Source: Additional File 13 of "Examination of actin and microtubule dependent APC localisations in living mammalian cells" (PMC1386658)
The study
The authors express human APC fused to GFP, full length or cut into pieces, in cultured COS-7 cells (monkey kidney line) and film where the protein lies and how it behaves.

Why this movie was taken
It is part of the deletion analysis. The cell expresses GFP-APC-N, the first 746 amino acids of APC joined to EGFP, truncated just after the armadillo repeats and so lacking the microtubule- and EB-binding domains. No drug treatment is described. Single panel, one channel, widefield fluorescence, 63x oil lens, 37°C, 12-18 h or more after transfection. The grey scale appears inverted, so darker means more GFP signal. One frame every 10 s, 50 frames, about 8 min; no clock or scale bar is visible. The black arrow and three arrowheads were drawn by the authors to mark places of interest; they are not signal.

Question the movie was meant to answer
Where in the living cell is this APC fragment found, and does its signal move or change over time?

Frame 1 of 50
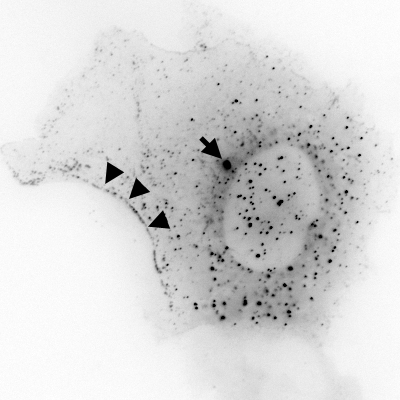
This COS-7 cell is expressing only the front end of APC: the N-terminal oligomerisation region and the armadillo repeats, tagged with GFP. In other work, full-length APC travels along microtubules and gathers at their ends near cell margins, using a kinesin-2 link through the armadillo repeats as well as C-terminal regions that bind microtubules, EB1 and kinesin-1 [PMC4895226]. The armadillo repeats also bind regulators of actin and adhesion, such as Asef and IQGAP1 [PMC3032772]. The experiment therefore asks where APC goes when it cannot bind microtubules directly, and whether it still moves.

At the start, the fragment occupies several pools. A diffuse pool fills the cytoplasm, densest around the nucleus where the cell is thick. The nucleus is only moderately paler, so nuclear exclusion may be partial, though cytoplasm above and below it adds haze in widefield. Many compact puncta, probably oligomers or clusters, are scattered through the cytoplasm and over the nucleus; whether those are inside it or above or below is not settled. One large body sits against the nucleus (arrow), possibly at the centrosome, which the armadillo region can target in other cells [PMC4880864], or an overexpression aggregate. Finer puncta line the concave cell edge (arrowheads), suggesting that the fragment can be at the cortex without its microtubule-binding domains, perhaps through membrane or actin partners. Whether this edge is free or touches an unlabelled neighbour cannot be seen. One frame cannot show which pools are mobile.

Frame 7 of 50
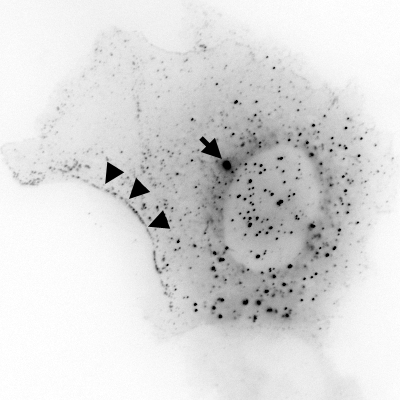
Over this first minute the fragment's pools prove to differ in mobility. The puncta along the concave edge and the large juxtanuclear body hold their places, so both are probably anchored, the former perhaps to cortical actin or membrane. The edge puncta show no advance or build-up like that described for full-length APC at microtubule ends, and look more like the immobile puncta that full-length APC forms at cell contacts in the same study.

Puncta overlying the nucleus also keep nearly the same constellation, with only small shifts, as if held in the nucleus or in the thin cytoplasm squeezed against it. Fine puncta across the lamella and most puncta in the cytoplasm on the far side of the nucleus stay put as well, so stillness is the rule in this cell.

The exception is the thicker cytoplasm below the nucleus and beside its indentation. There puncta change neighbours from one frame to the next, and a cluster at the indentation blurs and fades, either dispersing or leaving focus. These short displacements show no shared direction, which favours local jostling or diffusion in a crowded cytoplasm over slow directed transport. Fast motor runs are a different matter: at the roughly 2 µm/s seen for full-length APC in this study, a punctum would go about 20 µm between frames and could not be followed. The diffuse pools are essentially unchanged.

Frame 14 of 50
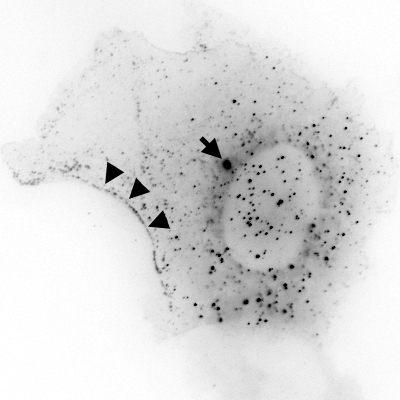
Over the next 70 s the fragment keeps the same division between held and mobile pools, so the difference looks like a property of each location rather than a brief pause. Puncta along the concave edge keep their pattern while the edge itself neither advances nor retracts. They are therefore probably tethered to a quiet cortex, and this continued attachment does not seem to need APC's own microtubule-binding domains. The juxtanuclear body also stays put, without visible growth or shedding.

Below and beside the nucleus, puncta keep rearranging in small steps with no common heading, and groups near the lower margin break up and regroup. A few large puncta there barely move, while puncta of similar size nearby do. Size alone therefore does not set mobility; local crowding or binding to the cytoskeleton or organelles probably contributes. Puncta over the nucleus shift only slightly, consistent with confinement, though their depth remains unresolved. No sustained runs toward the cell margin are evident, further weakening the case for directed transport.

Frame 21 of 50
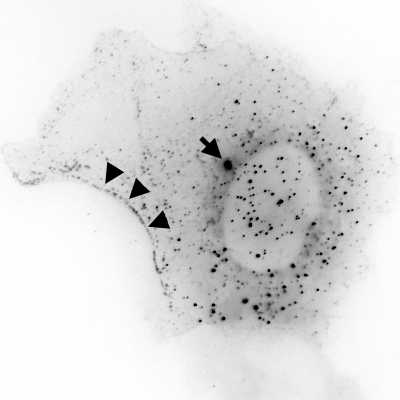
The fragment remains split between anchored and mobile pools, with no net redistribution after about 200 s. Puncta along the concave edge keep their spacing, as does a line of fine puncta crossing the thin lamella. The diffuse signal steps up slightly across that line toward the nucleus, so it probably marks a change in cell thickness such as a fold or an overlapping cell edge, though an actin bundle is not excluded. Scattered fine puncta on both sides of it also hold their places. Retention is therefore not special to the concave edge: fine puncta are held throughout the thin part of the cell.

Below the nucleus, the fragment's larger puncta keep exchanging neighbours. One moves by about its own width or two while the large punctum beside it barely shifts, and neighbours there crowd together and then separate. These look like transient encounters, possibly just overlap in depth, with no clear lasting fusion. Such short, unaligned steps fit hindered diffusion or cytoplasmic stirring better than sustained motor transport.

Puncta over the nucleus retain most of their constellation, and the juxtanuclear body shifts only slightly without visible growth. Both therefore remain confined, though the body's identity is still unresolved.

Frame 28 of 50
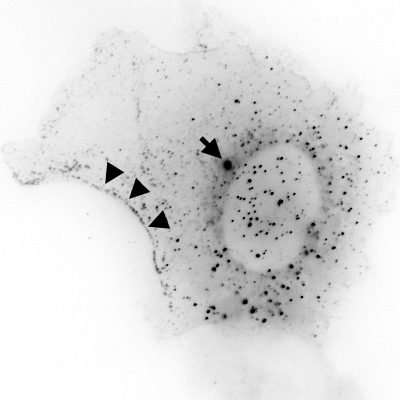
The fragment's puncta below the nucleus keep mixing locally while its edge, nuclear-region and juxtanuclear pools stay held, now for about 270 s. One large punctum barely moves while its neighbours shift by a few of their own widths. On the side of this region toward the concave edge, scattered puncta draw into a tight group, and near the lower margin two come into contact and later appear as one larger spot. That could be coalescence of oligomers or simply overlap in depth. Depth does matter here: another large punctum turns hazy in place over the last 20-30 s while puncta over the nucleus stay sharp, so it has probably moved up or down in this thicker cytoplasm. With steps in differing directions, diffusion or cytoplasmic stirring remains likelier than sustained motor transport.

A little further along the nuclear rim from where a cluster earlier blurred and faded, puncta gather in a granular patch. Protein at the indentation is thus rearranging, but because the site differs this does not show that the earlier puncta returned.

Puncta along the concave edge neither spread nor accumulate, consistent with stable tethering, although unchanged positions cannot exclude molecular exchange; a fly APC at cell junctions turns over within minutes while its pattern persists [PMC522808]. The constellation over the nucleus also persists, and the juxtanuclear body neither grows nor visibly sheds.

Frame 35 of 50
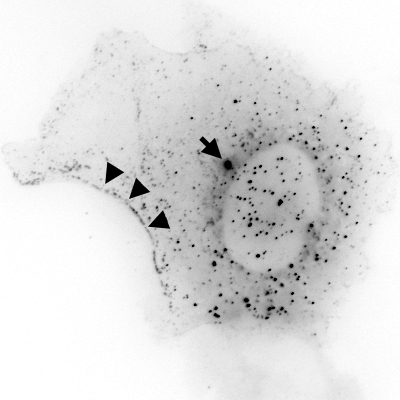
The fragment's puncta below the nucleus are still being stirred locally, while its other pools stay held at about 340 s. Near the lower margin, scattered puncta regroup into a short curved row within the last 20 s or so. They may be skirting an unlabelled organelle, or this may be a chance arrangement. The large punctum above them barely moves, again showing uneven local mobility.

Just below and left of the nucleus, two puncta that had been touching draw together and now appear nearly as one. Contact or oligomer coalescence is possible, but overlap in depth would look the same. The granular patch at the nuclear indentation smooths out again, leaving one persistent punctum, which supports reversible rearrangement or focus change rather than protein loss.

Puncta over the nucleus keep their constellation while those of similar brightness below the nucleus mix, so surroundings rather than size probably set mobility. The nucleus is not unique in this: bright puncta in the cytoplasm on its far side are nearly as still. The region below the nucleus therefore seems unusually loose or stirred, rather than the nuclear region unusually tight. The concave-edge puncta and juxtanuclear body also remain fixed, and no stream of puncta feeds the edge.

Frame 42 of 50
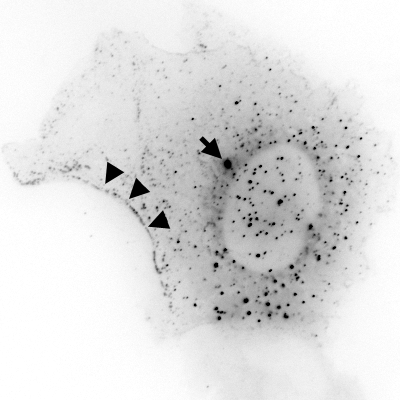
Below the nucleus the fragment's puncta continue to meet and mostly part again, now at about 410 s. The curved row near the lower margin reshapes within 10 s and then breaks up, leaving its members spread through the same region. That weakens the idea that they were skirting an organelle and favours a chance arrangement. The large, slow punctum above the margin also separates from the neighbour that had been almost touching it, and the tight group to its left loosens. Most contacts therefore look like transient encounters or overlap in depth. One larger spot at the right of the group could be two puncta joined, but overlap would look the same.

One contact has lasted: the pair that came together just below and left of the nucleus at about 340 s is still a single spot after 70 s and shifts as one. Chance overlap would not be expected to move together for so long, so these two have probably stuck or coalesced, as oligomers could.

The mixing stays local: displaced puncta take differing directions and none makes a sustained run toward the margin. The concave-edge puncta, the constellation over the nucleus and the juxtanuclear body keep their positions, so local retention without APC's own microtubule-binding domains persists through nearly the whole recording.

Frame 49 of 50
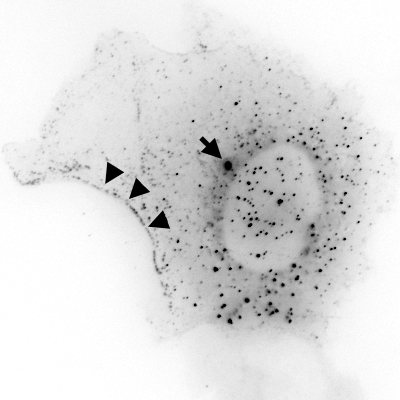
Below the nucleus the fragment's puncta keep mixing to about 480 s without net transport. The large punctum that had parted from the slow one stays nearby until about 430 s, then apparently shifts by two to three of its own widths within 10 s toward the loosened group on the left. There it meets smaller puncta to make an elongated clump. In the last 10 s the clump opens out, leaving one larger spot with a hazy streak beside it. That spot is probably the same large punctum, so it need not be newly coalesced. The slow punctum hardly moves throughout, while those to its right regroup in different directions. The size and irregular timing of such steps suit stirring or release from a local obstacle more than steady transport.

The concave-edge puncta, the constellation over the nucleus and the juxtanuclear body stay essentially in place. The oligomerisation and armadillo regions therefore appear sufficient for puncta and edge association, perhaps partly by pairing with the cell's own APC. Although this fragment keeps the armadillo repeats, which link APC to kinesin-2 in other work, its puncta make no sustained slow runs and do not accumulate at the edge. Other systems differ: a similar N-terminal fragment gathers at axon tips [PMC3167844], and full-length APC there needs both kinesin-2 and the C-terminal kinesin-1 link [PMC4895226]. The lack of visible transport here could thus reflect the missing regions, clustering at high expression or the cell type, and 10 s sampling could miss fast runs.

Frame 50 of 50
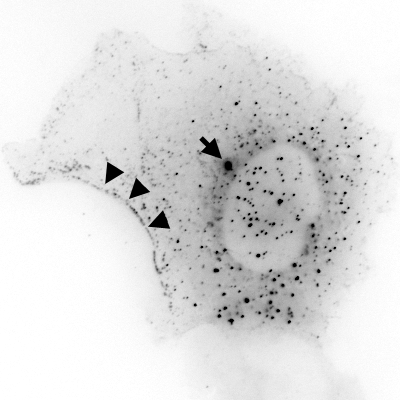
The fragment's puncta below the nucleus are still mixing in the last 10 s, and the contacts near the lower margin again prove mostly short-lived. A tight group to the right of the large, slow punctum loosens into separate spots, and an elongated spot to its left resolves into two. The hazy streak left by the earlier clump breaks into faint spots, so it was probably puncta moving or out of focus. The larger spot beside it persists but looks lobed, which suggests puncta in contact or overlapping rather than clearly fused. By contrast, the pair that joined just below and left of the nucleus at about 340 s is still one spot, about 150 s later, so a few contacts do last.

The concave-edge puncta, the constellation over the nucleus and the juxtanuclear body hold their places to the end, at about 490 s. The fragment is thus at the edge and remains there without APC's own microtubule- and EB-binding domains, although its arrival was not seen. Its cytoplasmic puncta are mostly still too, and jostle locally only below the nucleus and beside its indentation. The edge tether and the body's identity remain unresolved without actin, membrane or centrosome markers.

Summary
GFP-APC-N, the oligomerisation and armadillo regions of APC, occupies several pools in this COS-7 cell. These are a diffuse pool densest around the nucleus and only moderately paler over it, cytoplasmic puncta, puncta over the nucleus, a large juxtanuclear body and fine puncta along the concave edge. The puncta are probably oligomers or clusters.

From 0 to 490 s most puncta were held. The edge puncta, the fine puncta across the lamella and the juxtanuclear body kept their places; puncta over the nucleus, and most of those in the cytoplasm around it, shifted only slightly. The exception was the thicker cytoplasm below the nucleus and beside its indentation, where puncta exchanged neighbours throughout. Over 100 s more than half of the bright puncta below the nucleus moved further than about their own width, against almost none over the nucleus or at the edge. Groups formed and loosened, such as a curved row at about 340 s that broke up by 410 s and a clump that opened at about 480 s, but one pair that met at about 340 s stayed joined to the end. The steps shared no heading, which fits hindered diffusion or cytoplasmic stirring better than motor transport. No pool visibly grew or drained; a gradual dimming affected every region, including outside the cell, so it is not redistribution.

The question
The movie answers the question partly. Location is clear from frame 1: the fragment is diffuse in the cytoplasm, punctate throughout the cell, concentrated in a juxtanuclear body and present along the cell edge. Frames 1, 14, 28, 42 and 50 show the edge, body and over-nucleus patterns persisting, while puncta below the nucleus rearrange. The signal therefore moves locally but does not redistribute. The edge puncta resemble the static puncta of full-length GFP-APC at cell contacts in the companion movies, and nothing resembles its shifting clusters on microtubule ends. Without its microtubule- and EB-binding domains the fragment can thus be at the edge but shows no visible transport there. Fast motor runs cannot be ruled out: at about 2 µm/s, as reported for full-length APC in this study, a punctum would cover about 20 µm between frames. Stable puncta may still exchange molecules, whether the concave edge meets an unlabelled neighbour is unknown, and this is one cell.

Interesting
1. Mobility depends on place more than size. Puncta below the nucleus wander while equally bright ones over the nucleus and on its far side hardly move. The lower cytoplasm may be thicker and less dense in cytoskeleton; those over the nucleus may be held by chromatin or trapped in thin cytoplasm. The pattern is clear; the cause is uncertain. Confocal z-stacks with DNA, lamin, actin and microtubule markers would help decide.

2. Fine puncta line the concave edge and a second row across the lamella, where the diffuse signal also steps, but much of the remaining margin lacks such a continuous line. They may follow a cell contact, actin bundles, or a fold or overlapping edge. I am fairly sure of the pattern, unsure of the cause. Co-imaging actin, membrane and cadherin, latrunculin treatment and FRAP would test it; repeating this in cells depleted of endogenous APC would test pairing with that protein.

3. Puncta are mostly larger near the nucleus and finer in the thin lamella. Large clusters may be excluded from thin regions, or assemble where protein is abundant; the pair that stayed joined hints that clusters can grow by contact. I am moderately sure, since focus affects apparent size. Fast 3D tracking across expression levels, with hexanediol or oligomerisation mutants, would help.

4. The juxtanuclear body stayed the same size and in nearly the same place. It may be the centrosome, since the armadillo region is sufficient to target it in other cells [PMC4880864], or an aggregate. A centrosome marker and FRAP would tell: centrosomal APC exchanges quickly.

